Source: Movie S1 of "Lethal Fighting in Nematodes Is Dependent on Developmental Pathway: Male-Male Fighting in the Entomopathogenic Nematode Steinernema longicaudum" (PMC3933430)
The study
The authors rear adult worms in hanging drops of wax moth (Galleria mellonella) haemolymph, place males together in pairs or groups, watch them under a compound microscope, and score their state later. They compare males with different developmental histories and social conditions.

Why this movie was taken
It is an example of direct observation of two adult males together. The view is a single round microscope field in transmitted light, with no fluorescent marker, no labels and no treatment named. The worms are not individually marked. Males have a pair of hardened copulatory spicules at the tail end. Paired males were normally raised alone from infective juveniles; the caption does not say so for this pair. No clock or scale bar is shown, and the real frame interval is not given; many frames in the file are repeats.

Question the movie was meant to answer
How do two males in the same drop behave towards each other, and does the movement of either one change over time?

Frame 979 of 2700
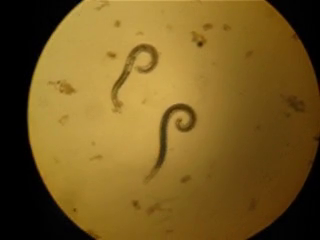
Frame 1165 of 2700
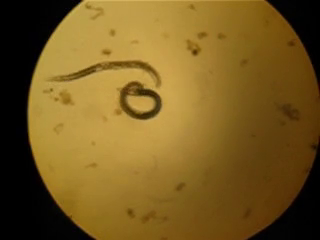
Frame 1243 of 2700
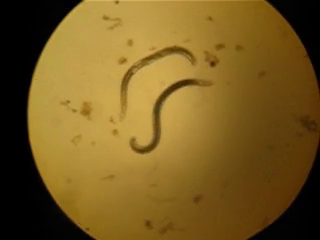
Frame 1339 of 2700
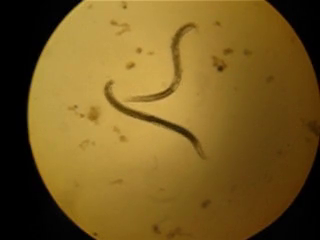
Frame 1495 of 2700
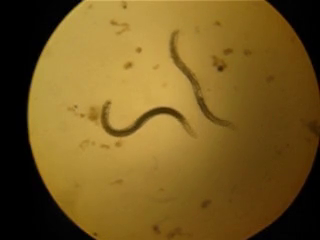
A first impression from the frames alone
Tail looping stops near a second, light tail contact, long after the strong grip ended. After release from the mutual grip (by about 517) the paler male's tail still hooks or loops strongly (616, 979, 1001, 1078). By 1155 to 1243, just after the two tails met, it is only an open arch, and no strong loop appears in any later sampled frame. The delay means the grapple did not remove hind-body function at once. Either damage from the grip showed itself late, or something at the second contact (spicule prick, secretion, touch-evoked inhibition) acted locally, or a fading arousal state happened to end then. The delay is the unexplained part, because a simple crushing injury should act immediately.

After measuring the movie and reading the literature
Beaten male worm stops curling its tail late
In one filmed fight the losing male kept curling its tail strongly long after it was let go; the last strong curl opened as the winner touched it again, but all seven earlier openings had reversed, so the film alone cannot tell a touch effect from a late step in the gradual paralysis that the authors already describe.

The tests that would settle the cause cannot be run here: there are no separated or solitary males on film, no replicate of this contact, and no view of the spicules. What follows is one male in one fight.

Two males grapple by their tails (about frames 271-506) and separate. The first reader saw that the paler male kept looping its tail long after release and stopped near a second tail contact. Full tracking confirms this. The hind half is bent 180-261 degrees, at times a closed loop, from 936 to about 1076. It then opens to 104 degrees by 1091, and the outlines first touch at 1081. No later traced frame shows a strong loop.

The reading is only partly right. The tail had opened and curled again in 7 of 7 earlier cases since release; the eighth opening is the only one that did not reverse. The opening preceded the moment when the rival's tail tip hooked on (1131-1151), and from about 1171 the rival's head end rests there. That weakens, without excluding, a spicule prick or secretion. After the contact the hind half goes on losing range for 1,600 frames. This fits the source caption, which says the victim gradually ceases to move its posterior part. I give progressive paralysis about 65%.

Several measurements go against a smooth decline. Tail range falls in one step at the contact (SD 59 to 15). Tail speed before it is not monotonic, rises slightly across it, and is biased low by closed loops. The head half was not slowing then; it slowed only after about 1700. Strong curling is also not the normal state: 18% of frames before the fight exceed 180 degrees, against 90% in the last bout. Ending a post-grip curling bout is therefore not by itself paralysis; the later loss of range is the better sign.

Touch may have triggered the opening. Three of three merged-outline events precede a large drop (p = 0.044), but one was not checked by eye, looser definitions give p = 0.07 and 0.15, and one large opening had no contact.

In S4 a victim also coils its tail after release, but ends with it hooked, not open. Delay recurs in 1 of 3 other movies; loss timed to contact was seen in none, with two viewed only as sampled frames.

Verdict: a real event, mostly covered by the paper's own caption. New here are the measured time course and an untested link to touch.

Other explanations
1. Touch-evoked uncurling that a weakened worm cannot reverse (can coexist with the main account as a trigger): about 40%. For: tight timing at 1081; step-like fall in range; at zero gap 3 of 3 merged-outline events precede a large drop (656, 841, 1081; mean 174 deg against 81 at shifted times, p = 0.044). Against: p = 0.07 (n = 4, gap up to 5 px) and 0.15 (n = 5, up to 8 px, one with zero drop); thresholds not fixed beforehand; 656 not checked by eye, so the p value may rest on a false contact; of 7 large drops in 531-1081, one (701 to 711) had no contact within 13 px and the fall at 1066 began at 14 px.
2. A new local injury or secretion at 1081-1151: about 15%. For: timing, step-like loss, tail tip hooked on at 1131-1151. Against: bend was already 104 deg at 1091, before the tail tip hooked on. Spicules not resolvable, so not excluded.
3. End of a curling or arousal bout without harm: about 15%. For: strong curling is rarer before the fight (18% of frames) than after release, and the open tail equals the pre-fight median (65 deg). Against: tail range keeps shrinking to 23-60 deg. The paper's 36 of 36 single males with normal activity at 24 h do not test curling in the first minutes.
4. Artefact: about 3%. Stage moves at 1186 and 1231 come later; the opening is plain by eye.
Rivals 1-3 overlap with the main account, so figures do not sum to 100.

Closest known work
PMC3933430 (opened), the only paper opened: same film; already reports gradual loss of posterior movement after release and repeated contacts. Left as new: a measured time course in one male, 7 reversed openings before the one that was not, and its timing to a contact.
PMC2715377 (search opening only): control of male tail posture during mating contact in C. elegans; healthy mating males, not a beaten rival.
PMC4103683 (search opening only): lethargy after copulation in C. elegans males; a motor state after contact, not paralysis.
Five searches returned no other paper on nematode male fighting; this is a limited search.

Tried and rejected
Single-threshold masks merged the worms during the contact of interest, so a threshold ladder was used. Contact as sole cause is not supported: 7 of 7 earlier openings reversed, and decline continued afterwards. The shifted-time test of contact against opening depends on the threshold (p 0.044, 0.071, 0.15) and is left open. My earlier statement that tail speed fell steadily before contact is withdrawn: the values are not monotonic and closed-loop frames bias them low. My earlier count of at least four contacts after release is narrowed to at least two clear ones. My earlier statement that the head half kept slowing is corrected: it slowed only after about 1700. S4 windows at 721-899 had head-tail swaps (sd over 100 deg) and were not used. S2 and S3 victims were not tracked.

